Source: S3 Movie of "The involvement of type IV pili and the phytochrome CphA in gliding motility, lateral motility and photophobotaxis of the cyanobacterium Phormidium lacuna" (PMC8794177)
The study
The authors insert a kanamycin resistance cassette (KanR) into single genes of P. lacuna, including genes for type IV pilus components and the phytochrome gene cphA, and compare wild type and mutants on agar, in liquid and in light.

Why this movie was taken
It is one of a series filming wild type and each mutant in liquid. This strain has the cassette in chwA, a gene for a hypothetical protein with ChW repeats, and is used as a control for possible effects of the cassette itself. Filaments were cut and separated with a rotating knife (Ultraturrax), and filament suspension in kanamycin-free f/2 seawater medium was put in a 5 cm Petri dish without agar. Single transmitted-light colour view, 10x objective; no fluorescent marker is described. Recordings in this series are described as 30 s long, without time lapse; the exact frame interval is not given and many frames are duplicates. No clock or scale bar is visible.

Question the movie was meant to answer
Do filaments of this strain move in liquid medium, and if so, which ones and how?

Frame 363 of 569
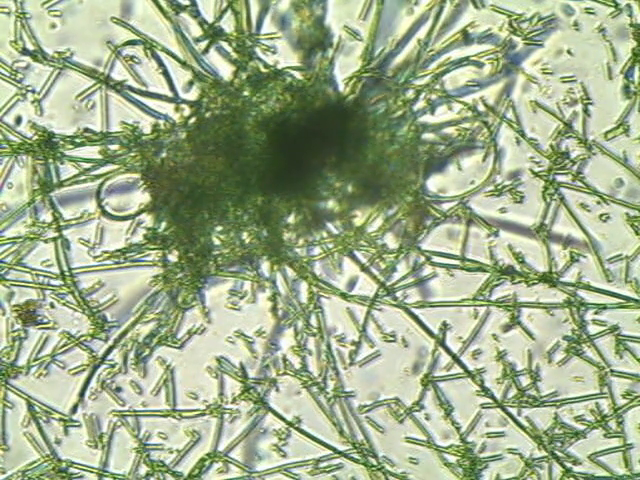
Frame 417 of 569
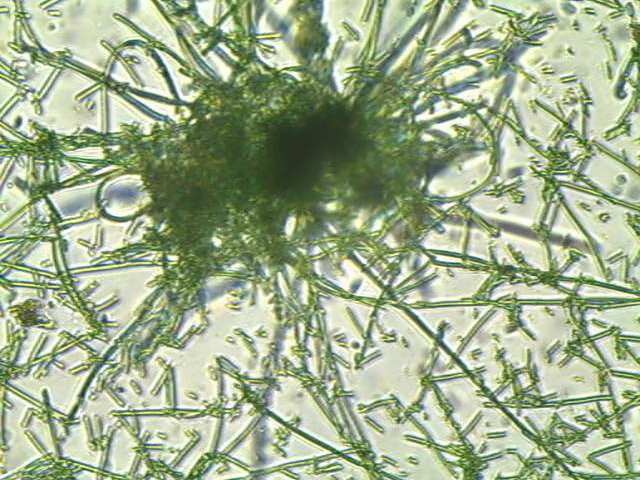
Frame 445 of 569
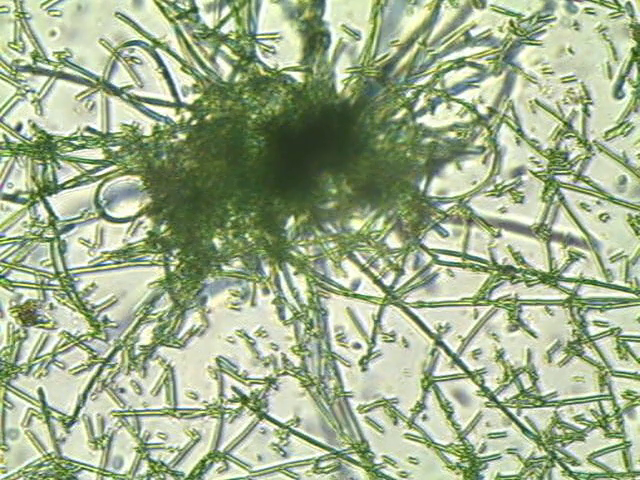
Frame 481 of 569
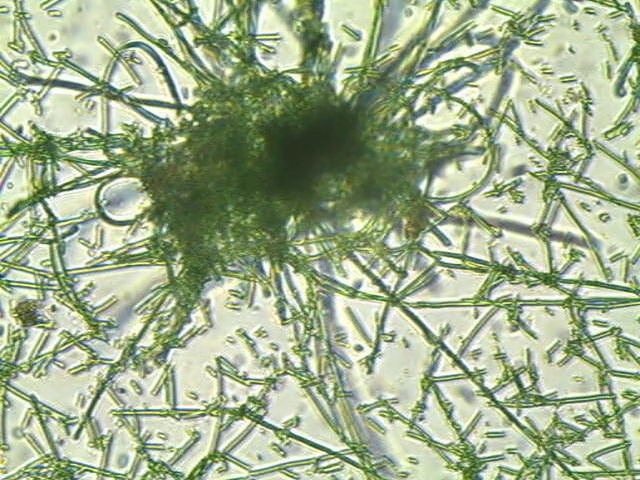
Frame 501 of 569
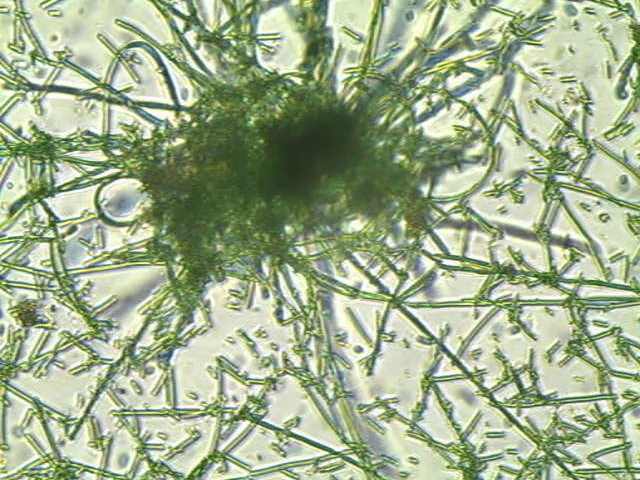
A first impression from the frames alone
A short, sharp filament end emerges beside the brown body and lengthens outward, an event the notes missed. The close-ups show no clear rod here at frame 374. A dark, sharp end is present by 417 and reaches progressively farther out through 445, 471 and 487, by roughly two filament widths after it first appears. It keeps nearly the same orientation and nearby pieces stay put, which suits axial sliding out of the clump better than swinging. With the lower-left filament it would be a second exit site on the opposite flank, so filaments may be leaving the clump at several places. The base is hidden, so a push from behind or tilt into focus is possible.

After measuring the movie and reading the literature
A filament end slides out of the clump
In one clump of filamentous cyanobacteria under liquid, one filament end comes out from under the edge and lengthens mainly along its own axis for a few seconds, swaying a little, before it is carried sideways onto filaments on the floor.

The weak points first. The rod's base is hidden, its shaft carries no usable marker (contradictory), and its height cannot be measured. So the path of one filament end is seen; its cause is not.

Filaments of Phormidium lacuna in liquid gather into bushes with ends pointing outward. At the lower right flank of one clump, the site is open background until about frame 396. A blurred tip shows at 400-408 beneath a thin crossing filament, and a rounded end by 414-417. Its visible length goes from 14.2 px at frame 420 to 29.7 at 494; the kymograph shows one continuous edge with a pause.

A centre-line fit made as a check gives 16.4 px along the axis and 5.9 px across it from 421 to 493, with direction held at 41-51 degrees and the crossing filament moving about 1 px. The motion is therefore mainly axial, but not purely: the tip sways one way at 439-454 and the other way at 469-493, when lateral and axial steps are equal. From about 484 the whole flank moves, and after about 500 the rod turns at the floor filaments. The reader's statement that neighbours stay put holds only until about 480.

Tilt into focus is the main optical rival. The first images are blurred and the shaft near its exit sharpens later, so some descent is likely. Yet sharpness near the tip is flat while the length doubles, which a tilt through some 60 degrees should not give (inference). I put net axial advance at 0.75.

The count is 1 of 1 rod here. Two other dark rods on this clump were not clear cases, so several exit sites are not shown. By eye, outward lengthening appears in 2 of 5 other movies, wild type and pilA1', untracked and with tilt open. One pilT crop shows no change, but that movie is not matched.

The paper reports lateral motion and hedgehog-like bushes in liquid, and its Fig 3B shows this field without this rod. Dispersal from, and back-and-forth motion in, aggregates of related species is known. What remains is a single, ordinary-looking case. The rough rate of 4 um/s exceeds the paper's agar range, but rests on indirect time and scale and on the rod not being carried by the clump.

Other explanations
(1) Rod carried outward by hidden clump deformation, as the cause of the axial advance. For: flank moves from 484, bushes deform commonly. Against: the visible exit is still at 420-480. About 0.35; compatible with the axial advance itself. (2) Tilt or settling into focus as the main cause. For: blurred first images, shaft near the exit sharpens, narrowing. Against: near-tip sharpness flat while length doubles. About 0.2; some descent is likely. (3) Pure swing before 498: direction stays at 41-51 deg; below 0.05. Swing does describe later frames. (4) Fixed rod merely uncovered: bright background is seen where the rod later lies and the tip moves; below 0.02. (5) Drift: rejected.

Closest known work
Nearest: PMC8794177 (opened), the source itself: same movie, lateral motion and outward-pointing bushes. What is left as new is only the frame-by-frame axial emergence of one end. PMC4561352, Lake Huron Oscillatoria (opened in passages): filaments in water aggregate within minutes and disperse from colonies; single filaments about 50-215 um/min; different species, sampled at 2 min. PMC4284469, Phormidium sp. KS (opened in passages): back-and-forth motion inside aggregates and a quotation of Naegeli on 'radiating dispersion'; measurements on agar. PMC12286601 (opened in passages): gliding with stops and reversals, about 0.5-1 um/s on agar and glass. PMC11178357, PMC12956854: search abstracts only.

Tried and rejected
Shaft-texture test: contradictory. First segmentation merged neighbours. Automatic mask angle unreliable while the rod is short, replaced by the centre-line fit. Consecutive-template tracking locked to zero shift; fixed-reference matching fails after about 500. A check frame 499 jumps because the tip merges with the floor filament; excluded. Push of the floor filaments by the tip: not claimed, as the flank and debris start moving at 484-496, before or with contact. Second exit site: two other dark rods at lower left and bottom of the main clump were viewed; one becomes more visible but also swings, the other moves only a few px axially; neither is counted as sliding. Floor-glider rate comparison not made.

